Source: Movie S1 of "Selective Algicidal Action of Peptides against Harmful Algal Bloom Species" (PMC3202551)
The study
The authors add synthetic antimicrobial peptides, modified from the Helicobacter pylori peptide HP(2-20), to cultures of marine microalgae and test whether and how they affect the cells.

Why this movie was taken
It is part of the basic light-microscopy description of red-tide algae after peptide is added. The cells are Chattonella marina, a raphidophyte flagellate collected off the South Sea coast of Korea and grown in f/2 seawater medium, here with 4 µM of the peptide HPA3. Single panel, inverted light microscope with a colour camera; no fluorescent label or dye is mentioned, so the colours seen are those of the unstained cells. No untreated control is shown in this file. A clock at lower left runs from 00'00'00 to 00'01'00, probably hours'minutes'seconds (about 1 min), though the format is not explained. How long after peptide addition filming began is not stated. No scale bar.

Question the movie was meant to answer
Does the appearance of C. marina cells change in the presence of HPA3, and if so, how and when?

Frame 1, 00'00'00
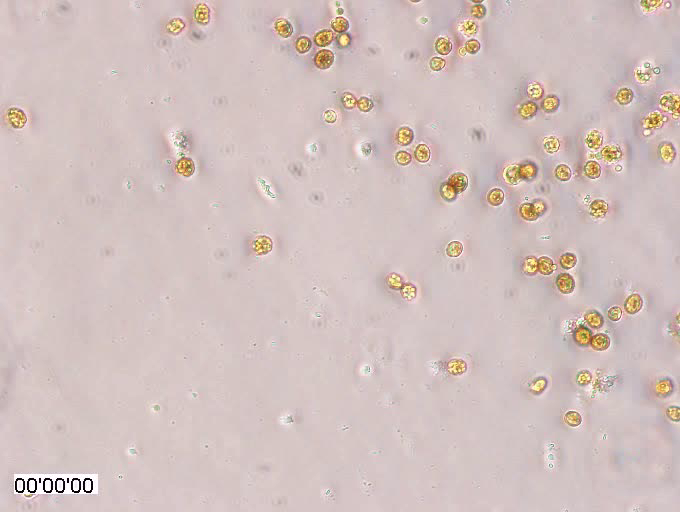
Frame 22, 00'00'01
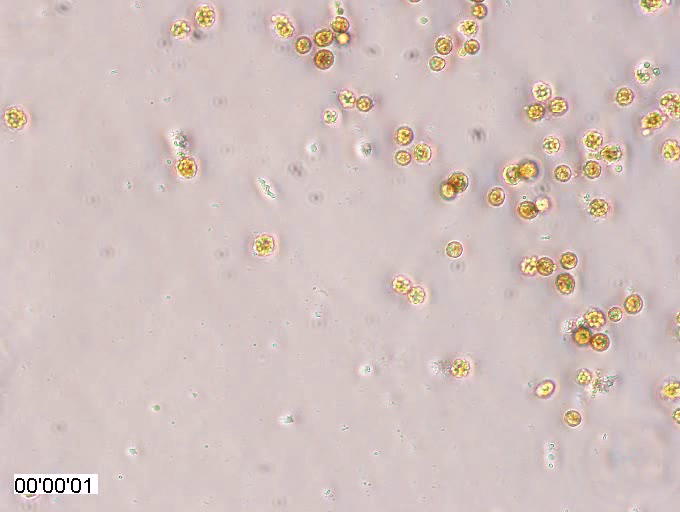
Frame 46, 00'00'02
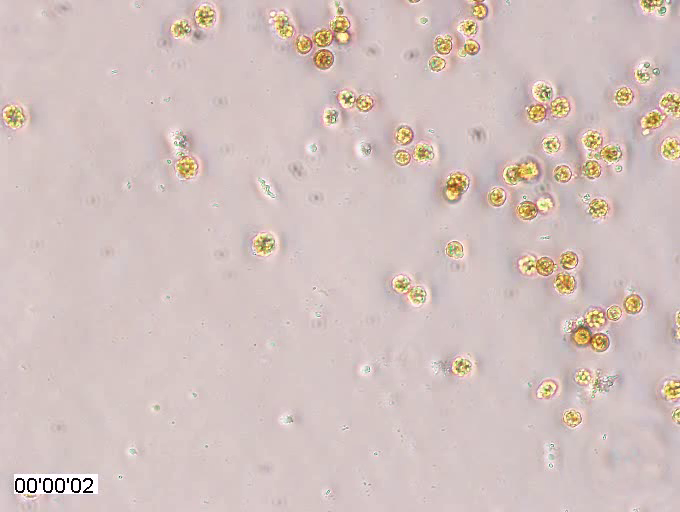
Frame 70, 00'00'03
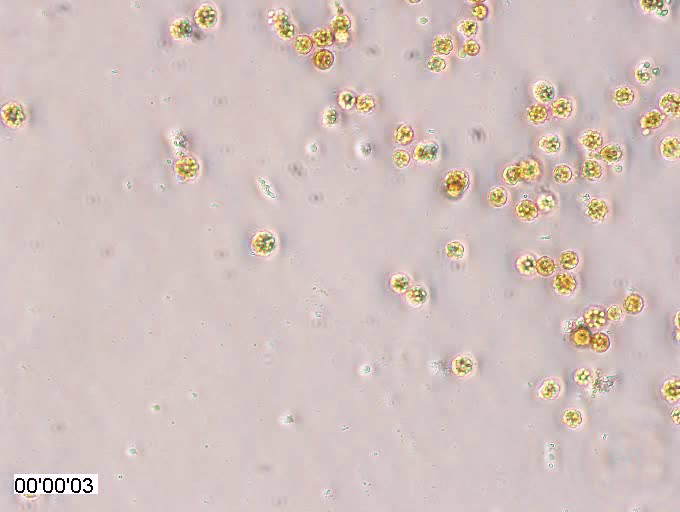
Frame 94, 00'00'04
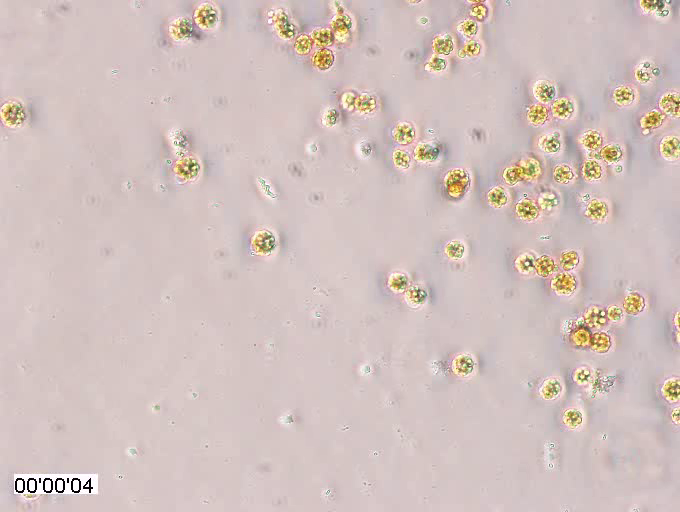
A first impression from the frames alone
Nearly the whole population starts swelling within about 5-8 s although nothing visibly arrives or mixes. Seen: most cells are compact at 0 s, many are lumpy and wider by 2-4 s, and the last dense ones follow by about 5-8 s. Small free particles stay almost in place, so no mixing front or strong flow crosses the field at onset. Inference: if peptide was already present, cells crossing a membrane-failure threshold so close together suggests either a narrow lag distribution or a shared trigger. That trigger could be peptide diffusing from above, a salinity step, or illumination starting when filming began. Light-sensitised membrane failure is a possibility the notes do not consider. The movie alone cannot choose among these.

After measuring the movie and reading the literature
Algal cells swell within seconds of peptide
Nearly all the measured algae swell into lumps of separate chloroplasts within about 7 seconds, but they start at different times, some before filming began, and no untreated movie exists to show what set it off.

What cannot be tested comes first: there is no vehicle movie, no addition time and no light control, so the trigger of this swelling is not known from the files.

Wall-less raphidophyte algae are expected to burst quickly when a pore-forming peptide opens their membrane. The question was whether this field swells so nearly together that a hidden common trigger, such as lamp light, is needed.

The rapid change is real. Of 50 non-edge cells, 45 enlarge by more than 15% before 7.2 s, at a median 1.63 s and a 10-90% range of 0.88-3.2 s. Four of the other five are already lobed at frame 1. It is not defocus: outlines of six inert objects shrink or stay nearly flat to 7 s, while four of four isolated cells grow 1.7-2.1-fold. No mixing front is seen, and neighbours are not alike. Weak trends with x and cell size remain, uncorrected for multiple tests.

Two parts of the claim weaken. First, 8 of 50 cells are clearly lobed at frame 1, 6 more are borderline, and burst debris is present. Pooled growth is fastest in the first second, with no waiting period. The response was therefore in progress for some cells; the other 36 look smooth or unclear, so for most the visible change does fall inside the movie. Second, timing is staggered: at least 6 of 50 still look smooth at 2.5 s, when others are fully lobed. The common transition near 8 s is partly a refocus, with area jumping in 45 of 50 cells as inert debris sharpens.

The best explanation is ordinary peptide lysis after a single addition shortly before frame 1. That cause and timing are inferred; the interval is not reported. A shared addition by itself gives near-common timing. Light is disfavoured by the cells already lobed at frame 1 and by the single S2 cell, unchanged on camera for about 7.5 s, but that is another peptide and lamp history is unknown. Diffusion from above or from one side and a handling effect remain open.

The paper reports swelling, membrane disruption and lysis within 2 min, citing this movie. A comparable rapid lysis of Heterosigma by surfactins is published. What is left as new is a crossing-time spread in one field with an unknown zero. The cells also look more like the paper's H. akashiwo than its C. marina, and the dose fits the former's IC90; this is suggestive only.

The finding is mostly the published result, with its synchrony overstated.

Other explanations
1. Lamp-triggered or light-sensitised failure, about 3%, untested. Against: 8 of 50 cells already lobed and debris present at frame 1, though the lamp may have been on before recording; the single S2 cell is unchanged on camera for about 7.5 s, but with another peptide; untreated cells in Fig. 1 are intact stills. For: most cells change after frame 1. 

2. Peptide diffusing from above or from one side as the pacing step, about 12%. For: a marginal x trend (rho 0.29, p=0.04 at two of five thresholds, uncorrected); mixing is not described. Against: darker, out-of-focus cells are not earlier (rho -0.03 to -0.12), neighbours not alike. Height was not measured directly; a front uniform over this field cannot be excluded. 

3. Salinity or handling step, about 7%, untested. Against: peptide dilutions were in f/2 medium. For: no vehicle movie; the paper notes raphidoflagellates change shape easily. 

4. Focus artefact for the whole effect, below 1%: inert outlines shrink or stay flat while 4 of 4 isolated cells grow. It does produce the 7.2-8.3 s jump in 45 of 50 cells. 

5. Signal from lysing neighbours, about 2%. Against: nearest-neighbour p=0.29-0.54; a weak effect would be missed with 38-46 cells.

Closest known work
Nearest, PMC3202551 (opened, source): same swelling and lysis within 2 min, same movie. Left as new: only per-cell crossing times in one field, with unknown addition time. 

PMC9748430 (opened at passages): surfactin-containing extract makes H. akashiwo swell, rapidly disintegrate and release contents, with a supplementary video (not watched); its activity is stated to be unaffected by light exposure. Different amphiphile; no onset distribution in the passages read. It cites Wang et al. 2005 on rhamnolipid lysis of H. akashiwo (not opened). 

PMC13420454 (opened at passages): cell-by-cell timing after peptides in E. coli, over minutes. 

PMC5509375 (abstract only): single-cell timing of LL-37 permeabilisation in E. coli.

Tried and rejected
Crossing times to 14 s were dropped because the refocus inflates late area; analysis was restricted to under 7.2 s. Position, size, darkness and nearest neighbour were tested at five thresholds, uncorrected: weak size trend, marginal x and y trends. An inert-object size control was added and came out against a focus explanation before 7 s. Territory areas are approximate in clusters; shape counts at 0 and 2.5 s are by eye, by one unblinded reader. My earlier statement that the file 'does not contain the start' is narrowed to 8-14 of 50 cells. Frame-difference peaks every 12 frames look like compression keyframes, not splices (inference).

